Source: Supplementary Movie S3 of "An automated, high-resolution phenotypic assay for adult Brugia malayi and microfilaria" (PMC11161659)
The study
The authors wrote a MATLAB program, BrugiaTracker, to measure movement and body shape of the parasitic filarial worm Brugia malayi in vitro, using separate methods for adults and for microfilariae (mf, the larval stage).

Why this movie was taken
It is one of five example outputs (S1 to S5) of the mf tracking. A single mf without drug is filmed; mf were released from excised heads of infected Aedes aegypti mosquitoes onto glass slides coated with agarose gel. There is one panel, with no fluorescent marker. The coloured lines are drawn by the software: the green-cyan outline is the detected worm boundary, the yellow-orange line is the midline skeleton (built from 74 key points), the blue circle marks the head and the red circle the tail. Frames are 640 by 480 pixels; no clock or scale bar is visible, and the mf frame interval and scale are not stated. About half of the file's frames are repeats.

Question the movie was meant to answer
How do the body shape and position of a single mf change over time, and does the software's outline, midline and head/tail marking follow the worm?

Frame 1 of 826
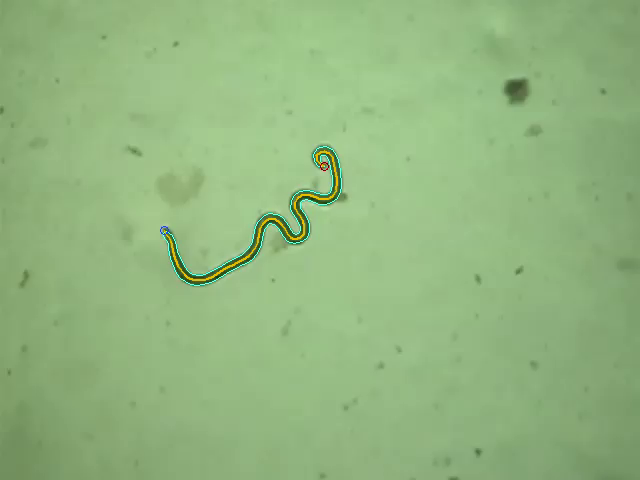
The animal is a single Brugia malayi microfilaria, the larval stage that mosquitoes pick up from human blood. From nematode biology, it moves with longitudinal body-wall muscle only: motor neurons excite muscle on one side, largely through acetylcholine, while GABA helps relax the other. Shortening one side against internal pressure and a flexible cuticle bends the body rather than squashing it. Bends travelling along the body, pushing against the agarose and fluid film, can drive it forward or backward. The experiment records this activity without drug, giving a reference for treatments that disturb nerve or muscle.

Here the larva holds about six bends. Their direction alternates through the midbody, so opposing muscle is probably contracted at several levels at once, while the tail hook curls in the same sense as the bend before it. Curvature is uneven: a broad bend behind the marked head leads into a nearly straight stretch, then tight bends and the hooked tail. Such strong, varied flexion suggests an active larva rather than a limp one, but one frame cannot show whether the bends are travelling or in which direction.

The outline and midline follow the body, even around the tail hook, without bridging the gap. Both ends look slender at this resolution, so I take head and tail from the software's labels.

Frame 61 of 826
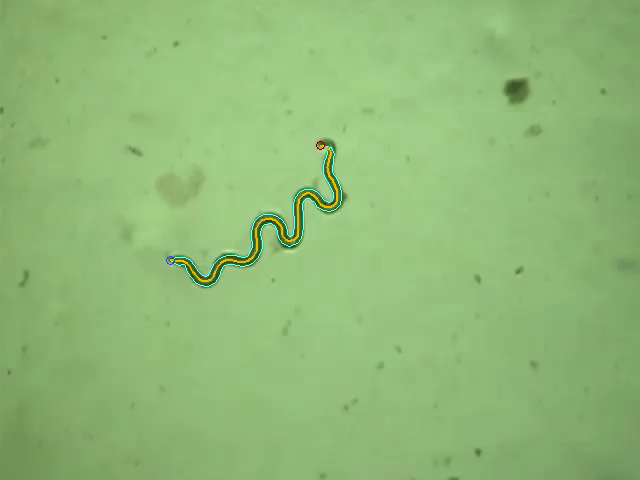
The larva is re-bending its body while largely staying in place, so this interval shows active flexion rather than clear travel. The anterior end changes most: the head swings over, hooks briefly the opposite way, then straightens outward, while the nearly straight stretch behind it gains a new bend. Muscle on opposite sides has probably taken over at neighbouring levels, shortening the wavelength there.

The midbody bends stay close to the same places on the agarose and several of the anterior ones deepen, but every bend comes to lie nearer the head along the body, by roughly one to two body widths. The front is therefore drawing back slightly into its own bends, taking up length there, rather than pulling body forward; I see no clear crawling wave.

The tail hook opens, but its extent is uncertain. The outline still fits head and midbody, while dark material lies outside it around the hook and the tracked length falls by about 5%. The software is therefore cutting the hook short, which exaggerates the uncurling and leaves the true movement of the tail tip unclear.

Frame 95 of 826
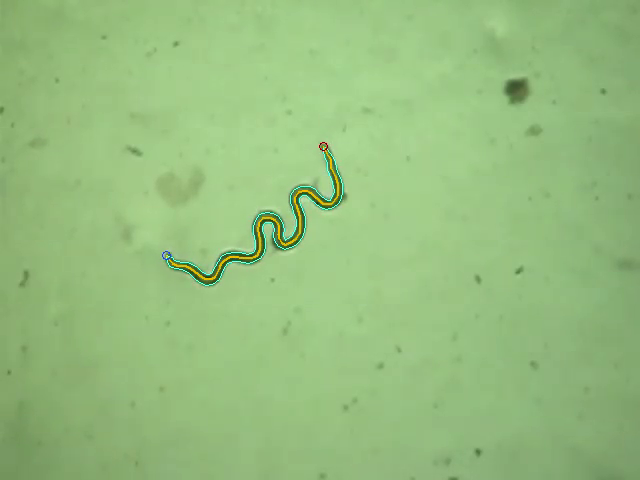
The larva sweeps its head from side to side while the rest of the body holds its bends, which looks more like probing than travel. The head curls toward one side, reaches outward, then swings to the opposite side and draws slightly back. The bend formed just behind it flattens instead of passing down the body, so anterior muscle probably switches sides without recruiting the segments behind. In C. elegans, head muscles can bend partly independently of the body; a similar arrangement here is a guess.

The midbody and posterior bends shift by less than about a body width toward the head, while the first anterior bend edges tailward and opens. The body is therefore bunching slightly rather than advancing.

The tail hook opens into a nearly straight end, then moves slightly forward, probably through relaxation on the hook's inner side or pull from the body ahead. The dark material outside the tail outline is largely gone, so the uncurling is real, even if clipping exaggerated its start.

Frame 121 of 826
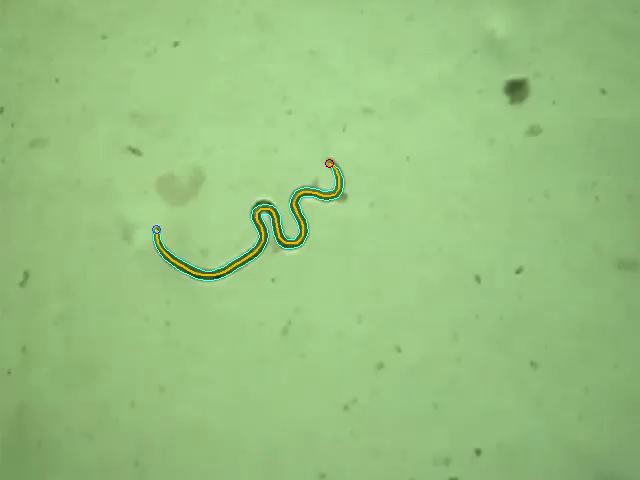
The larva now reaches forward: its anterior bends open into one long, smooth arc and the body behind slides ahead. The small kinks behind the head flatten first, then the arc evens out and the tip curls further toward its inner side. Alternating contraction has probably given way there to mild shortening along one side with the opposite side relaxed.

The tail tip moves toward the head by about two body widths, roughly following the curve ahead of it, while more body lies in front of the midbody loop. The bends therefore stay nearly fixed on the agarose as the body passes through them, so each bend shifts tailward along the animal. C. elegans crawls forward this way, and here the tight midbody bends probably provide grip. Whether this becomes sustained travel is not yet clear.

A dark rim outside the outline at the tightening loop suggests the tracker cuts that corner slightly; head and tail labels stay consistent.

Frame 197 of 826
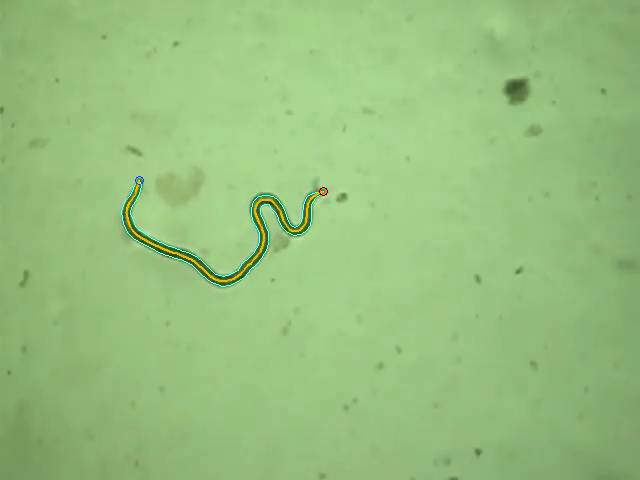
The larva is now crawling forward, and the advance that began in the last interval continues. The head reaches outward, lengthening the anterior body ahead of the loops, while the tail tip moves roughly four body widths forward, around its former hook and along the track of the body ahead. The hook vanishes mainly because the body slides out of it, and the sharp midbody loop stays nearly in place, presumably gripping the agarose.

The head also starts new bends. It first turns outward, away from the old arc, then swings back the other way, leaving a shallow reverse bend behind it. Unlike the earlier probing bend, this one persists and shifts tailward, so segments behind the head are probably recruited in sequence. It moves back over the agarose too, suggesting some slip. The loop behind the sharp one shallows as its crest shifts sideways by about a body width, perhaps because the body feeding through it is drawn tighter.

The tracked length looks roughly steady, so this travel is not an artefact of clipped ends.

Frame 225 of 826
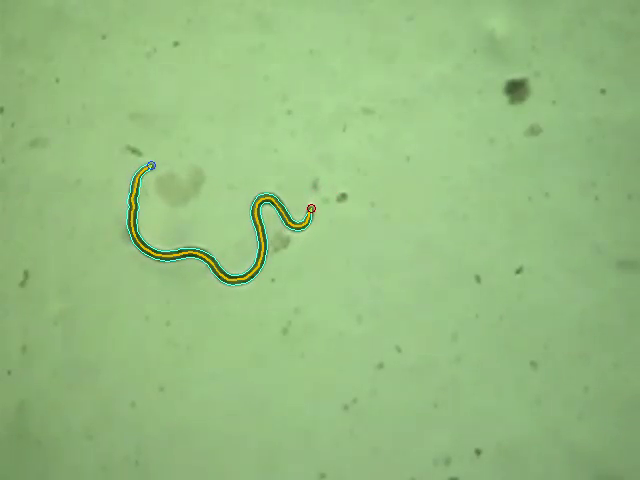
The larva keeps crawling forward, and the wave from the head now spreads into the body behind. The head first reaches outward, then its gain slows as the tip curls back toward the inner side of the first bend, probably through renewed shortening of muscle there. Meanwhile that bend rounds out and shifts tailward along the body, and the shallow opposite bend behind it deepens, which supports the idea that segments on alternate sides are recruited in sequence.

The tail tip slides about two body widths along the track of the body ahead. The tail therefore looks hooked again mainly because less body remains beyond the last loop, not necessarily because its own muscle has contracted. The sharp midbody loop stays almost fixed on the agarose, while the broad loop ahead of it drifts tailward by about a body width, so grip is uneven and some thrust is probably lost to slip.

A small notch in the outline behind the head is more likely tracking roughness than a real kink.

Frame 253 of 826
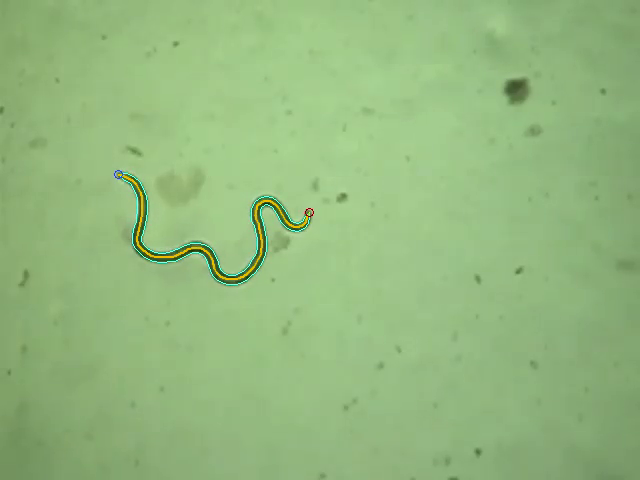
Forward travel has nearly stalled while the larva sends a new bend, opposite in sense, into its anterior body. The head first straightens out of its inward curl, then flips quickly to the other side, about two body widths across. After that the change is slower: the tip reaches outward by barely a body width as the new bend broadens and moves tailward. Anterior muscle on the formerly stretched side has probably taken over, with segments behind then recruited in sequence, so this looks more like the start of another crawling wave than the early probing that died out behind the head.

The first bend tightens and the opposite bend behind it deepens, so the anterior body folds rather than advances. The sharp posterior loop stays put, and the tail tip slips forward by only about half a body width. Thrust from the new wave has probably not yet reached the rear, though weak grip anteriorly could also explain this.

The outline notch is gone, consistent with tracking roughness, and the head and tail labels survive the fast swing.

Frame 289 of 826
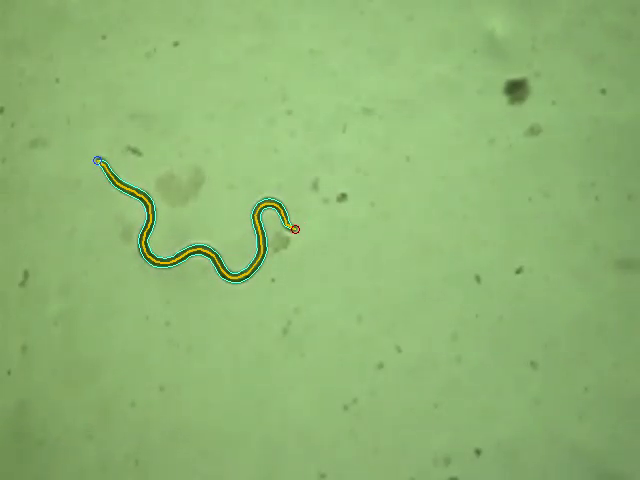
The larva resumes forward crawling as the bend started by the last head swing spreads into the body behind. The head reaches about two body widths outward and the tail tip slides a similar distance around its last hook, so the whole animal advances instead of folding. The terminal hook largely disappears as the body draws out of it, perhaps helped by relaxation along its inner side. This supports the earlier reading that the stall was a brief lag before the new wave produced thrust.

The new bend moves tailward along the body and tightens, probably as segments behind the head shorten on the same side in turn. Meanwhile the tip curls briefly the opposite way, then reaches outward again, leaving a shallow reverse bend behind it that may seed the next half-wave. The anterior bends slip back over the agarose by up to about a body width, while the rear loops shift less, so grip still seems better toward the tail.

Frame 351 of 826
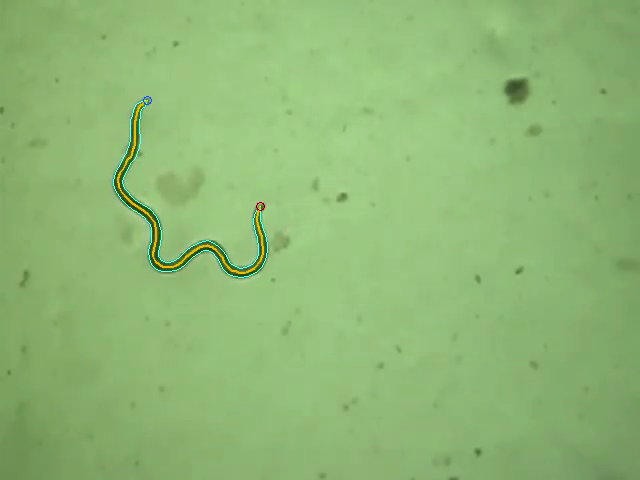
The larva turns and then crawls forward again, as the shallow reverse bend behind its head grows into a full new half-wave. The head first draws in and swings across by about two body widths while the tail slips forward only slightly, so the anterior body folds. The head then reaches out along a new course by about six body widths in one sustained push, slowing only near the end, and the tail slides about four around its last bend. This repeats the earlier fold-then-advance sequence, probably because a new contraction must become a gripping bend before it delivers thrust.

Once formed, that bend stays almost fixed on the agarose while the body lengthens ahead of it, so the front now grips better than before. The next bend back opens and slips by nearly two body widths, and the sharp loop behind by more than one. As one bend forms near the head, the last runs off the tail, leaving it nearly straight: the body has passed along its own wave. The tip finally curls inward again, perhaps beginning another turn or only probing. The tracking keeps head and tail consistent throughout.

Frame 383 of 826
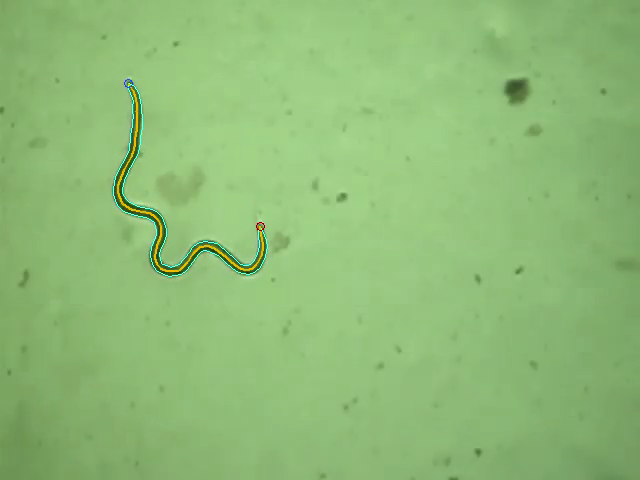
The larva drops its inward head curl and starts the opposite half-wave while still crawling forward. The curl deepens slightly while the head gains no ground, then the head swings quickly straight and goes on to bend the other way, so the earlier curl was probably probing. Muscle on the formerly stretched side has probably taken over, and a smooth arc now joins the tip to the slight bend of the same sense behind it.

The head gains about two body widths outward. The tail tip slides a similar distance around its last loop, mostly after the swing, again suggesting that thrust reaches the rear late. The reverse curve near the tip runs off the tail.

The first large bend rounds out and slips back over the agarose by about a body width, and the bend behind it tightens, so the better front grip was temporary. The hindmost inward bend stays almost fixed and probably anchors more of the push.

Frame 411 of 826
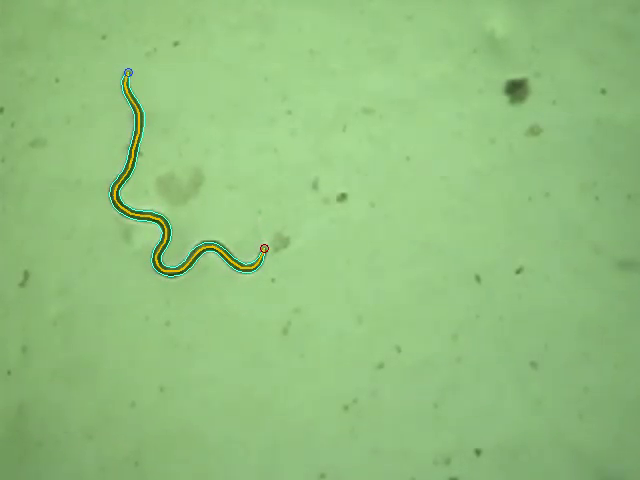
The larva keeps crawling forward, and its head begins the next half-wave as the arc it started last time becomes a proper bend. The tip first curves further into that arc while gaining little ground, then quickly swings back and hooks slightly the other way as it reaches outward. Muscle on the formerly stretched side has probably taken over at the tip, while the arc, now more sharply curved and further back along the body, suggests recruitment of segments behind. Whether the new tip curl spreads or remains a probe is not yet clear.

The tail tip slides steadily around its last loop by about two body widths, even before the head swings, so rear movement does not always wait for a head turn as earlier notes implied. The head gains only about one width. The difference is probably taken up in the anterior bends, which bulge sideways by about half a width, while the rear loops remain nearly fixed and presumably keep their grip.

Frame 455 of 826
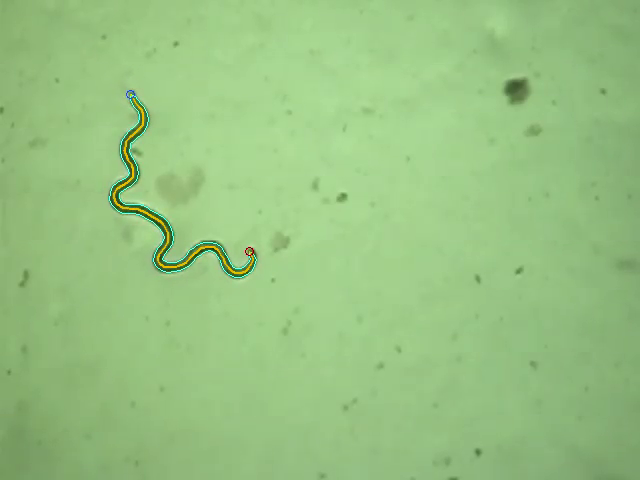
The larva briefly finishes its forward push, then begins to back up, the first clear rearward movement here. At first the head curl deepens and the tail slides further around its last loop. The head then uncurls to the other side and draws back about two and a half body widths. The mid and rear bends stay nearly fixed on the agarose, so they shift headward along the body, opposite to the forward crawl. In C. elegans, separate motor neurons (A class) drive backward waves [PMC5780044]; a similar switch here is a guess.

Only about one body width of tail feeds back beyond the rear bends, while the tracked body reads about 5% shorter. Part of the withdrawal may therefore be real shortening, through muscle contracting on both sides, though arching out of the focal plane or tracking error could look the same.

The nearly straight anterior stretch folds into two new tight bends, probably because the head is drawn back faster than the midbody yields, with alternating muscle contraction helping. The tail curls inward instead of retracing its old track, suggesting active shortening on that side. The earlier head curl disappears without spreading backward, so it was a probe. Whether the larva sustains the reversal is not yet clear.

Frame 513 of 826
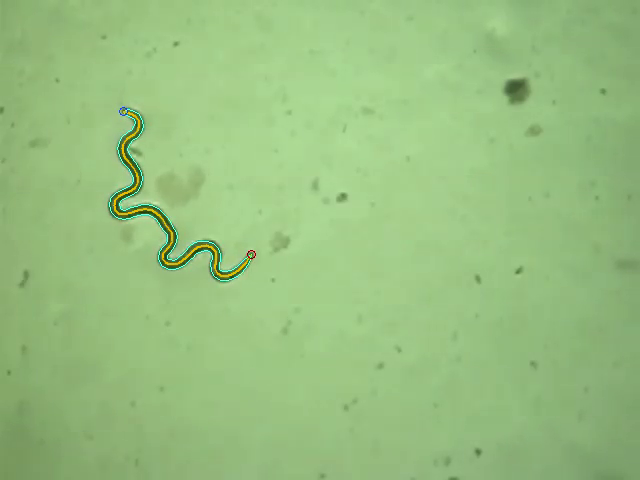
The larva's reversal does not become sustained backing; it pauses, pushes forward weakly, then bunches again. At first the head curl relaxes slightly, then tightens quickly, carrying the tip sideways. Meanwhile the next few bends shift tailward by about a body width along the animal, and slightly over the agarose, so body feeds forward only to be taken up in the curl and in deeper curves. In the second half this reverses: the curl partly reopens, the tip pulls in again with a sharper first bend, and those bends move headward along the body by a similar amount. One side's muscle probably stays dominant in the head, with varying contraction, rather than starting an alternating forward wave. The head ends one to two body widths further back, while the tail tip holds almost the same spot on the agarose.

At the rear, the last bend moves headward over the agarose by about two body widths, faster late, while the tail beyond it unhooks and straightens. This is the direction of a reversing wave, perhaps with contraction switching forward from the tail, but the absence of tail travel suggests slip or opposing push from the front. Passive compression could also contribute. The outline and end labels follow the body throughout.

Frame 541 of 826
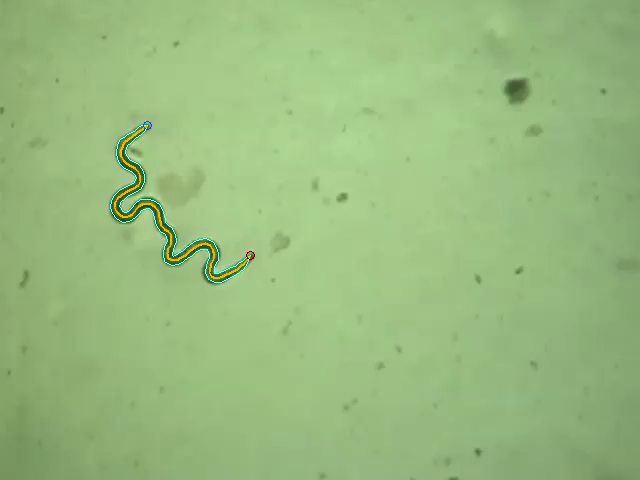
The larva is still bunching, with the front drawing back while the tail tip stays in place. The inward head curl opens slowly, then straightens abruptly and swings to the other side, slowing as it extends; the tip ends about two and a half body widths away. Muscle on the curl's inner side has probably relaxed as the opposite side took over. The curl disappears at the tip instead of moving tailward, and the straightened head joins the next bend of opposite sense. That bend barely moves on the agarose but now lies closer to the tip, as expected if the front is backing through its own bends.

The midbody loop and the bend behind it tighten, probably taking up some of the withdrawn length. Small kinks appear in the stretch behind them, perhaps from compression or local contraction, though outline roughness may exaggerate them. The last bend creeps headward by just under a body width while the loop two bends ahead of it shifts tailward, so opposing pushes probably still block rearward travel.

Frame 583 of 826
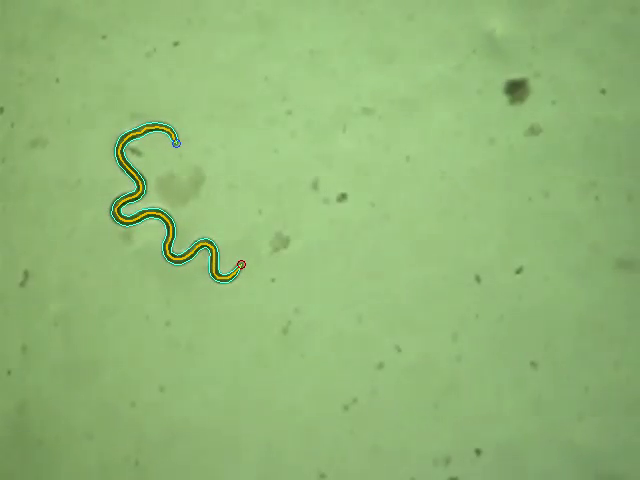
The larva leaves its bunched state and crawls forward again. The head first turns slightly inward, then reaches outward, until the stretch ahead of the first bend is about three body widths longer. That bend barely moves on the agarose, so it shifts tailward along the animal and probably anchors the push.

The tail tip slides forward only one to one and a half body widths around its last bend, so it supplies about half of this gain. The kinked midbody stretch smooths early and gives up length, but the bends around it take that up, so the body between first and last bends keeps the same total length. The other half of the gain appears instead as the tracked body itself reading about 4% longer. That would fit a larva that had shortened while bunched and now relaxes muscle on both sides; kinks or arching that the midline could not follow would look similar. The last bend slips back by about half a width.

Late on, outward progress stops as the tip curls in the same sense as the first bend, probably through shortening on that side. This makes a broad C-shaped front, but it is not yet a new half-wave.

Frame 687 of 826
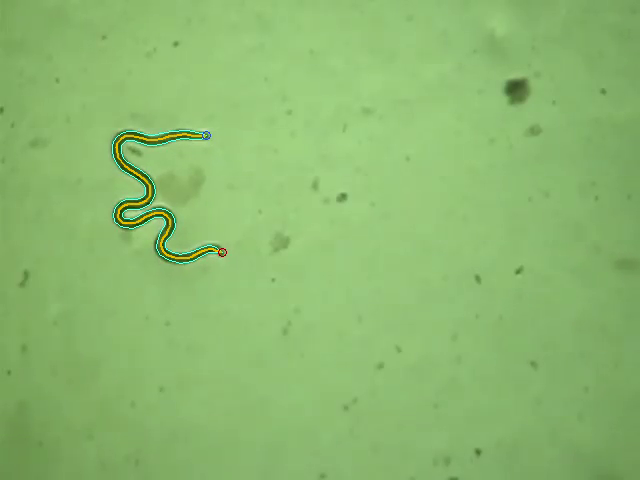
The larva crawls forward again, then checks and begins to bunch at the end. The inward head curl first deepens, then reopens and flicks outward, probably as muscle on the stretched side takes over. The resulting shallow reverse bend persists and moves tailward along the animal, while the arc behind it draws into a tighter first bend, so this is a real new half-wave and not a probe.

The tail tip slides around its last loop by roughly five body widths, fastest after the head swings, so the hindmost bend runs off the tail. The head reaches outward less, and much of the difference goes into the next bend, which bulges about one width, and the tightening midbody loop. The first bend stays nearly fixed on the agarose and probably provides grip.

Late on, the tip curls inward, straightens and draws back about one width while the tail stays nearly in place. The midbody loop closes further, its arms almost touching, so the larva is probably storing slack again; a reversal is not established.

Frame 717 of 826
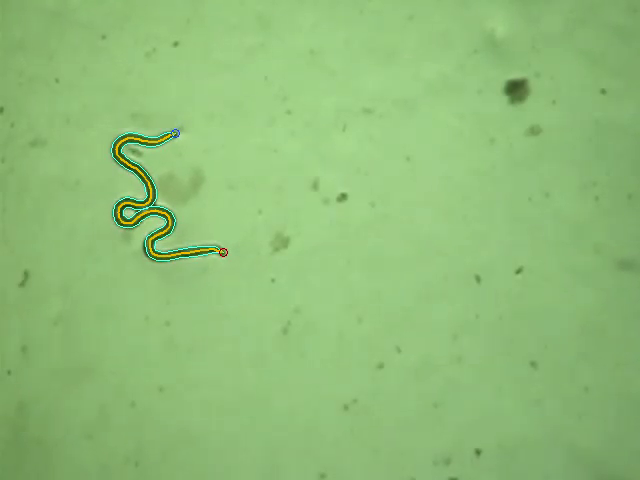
The larva is bunching again: the body slides backward through its own bends while the tail tip stays put, which confirms the slack storage suspected last time. The head draws back nearly three body widths at a fairly even pace. The first bend and the shallow reverse bend behind the head stay close to their places on the agarose, so both now lie about two to three body widths nearer the tip. The slight inward curve at the tip is lost, leaving the end turned outward.

The backward slide is not confined to the front. The midbody and rear bends are nearly as fixed on the agarose, yet they too shift about two to three widths headward along the body, and one to two widths more body now lies behind each. The midbody loop takes up a little of this length, rounding until its arms touch. The rest goes mainly into the last bend, which shifts headward by about one width and leaves a longer, straighter tail, while the tracked body also reads about 2% shorter. A backward wave that reaches the rear but is absorbed there, probably by slip or friction at the tail, would fit; passive compression could contribute. The midline still follows the closed loop without taking a shortcut.

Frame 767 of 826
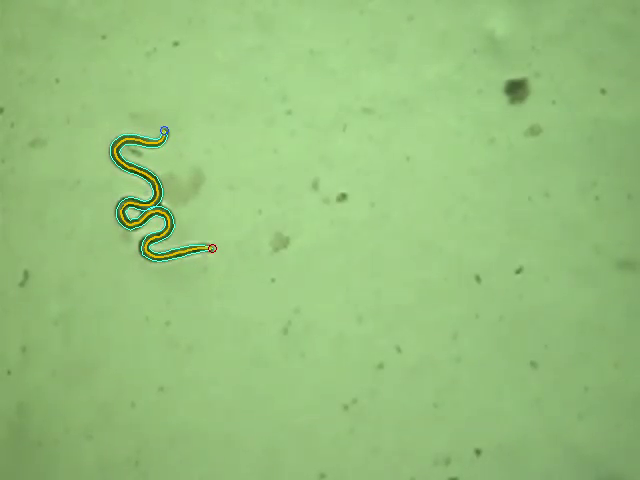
The larva backs up a little more, then stops, but it stays bunched: the tail creeps forward while the head swings from side to side without gaining ground. The tail tip holds still at first, then slides about one body width around the nearly fixed last bend, so forward drive has probably resumed at the rear. That length does not reach the front. Some of it probably goes into the second bend, which bulges sideways by over half a width, while the midbody loop stays closed and its touching arms may add friction.

The head first swings inward, erasing the shallow reverse bend behind it and joining the first bend in a broad C. It reaches out briefly by about a body width, then flips back and hooks sharply outward, and the front slips back by roughly half a width. Opposing anterior muscles have probably taken turns dominating. The first bend barely moves on the agarose throughout, so the inward swing was a probe that did not spread; the final hook could be another, or could seed a new half-wave.

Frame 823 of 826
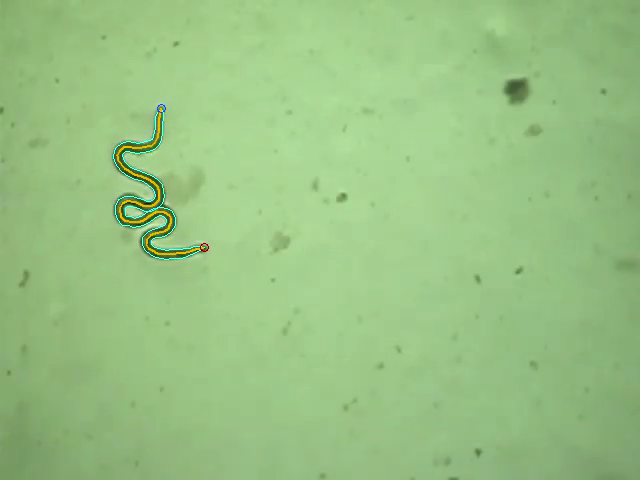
The larva starts forward again, and the sharp hook at its head proves to be the seed of a new half-wave, settling what was left open last time. The head quickly reaches outward by about two body widths, partly by unbending the tip, while the hook rounds into a bend that persists several widths behind it. That bend stays close to one place on the agarose, so segments further back have probably taken over the contraction.

The advance then checks: the head draws back by just under a width, swings to one side, opening the new bend, then swings back, restoring it, and regains the lost ground. Opposing anterior muscles are probably still competing.

The tail tip slides forward by just under one width, mostly during the first reach. The first bend narrows and its front arm slips back by about a width, while the midbody loop stays closed. Thrust is therefore still partly lost to slip, and the larva remains bunched, though active, as the movie ends.

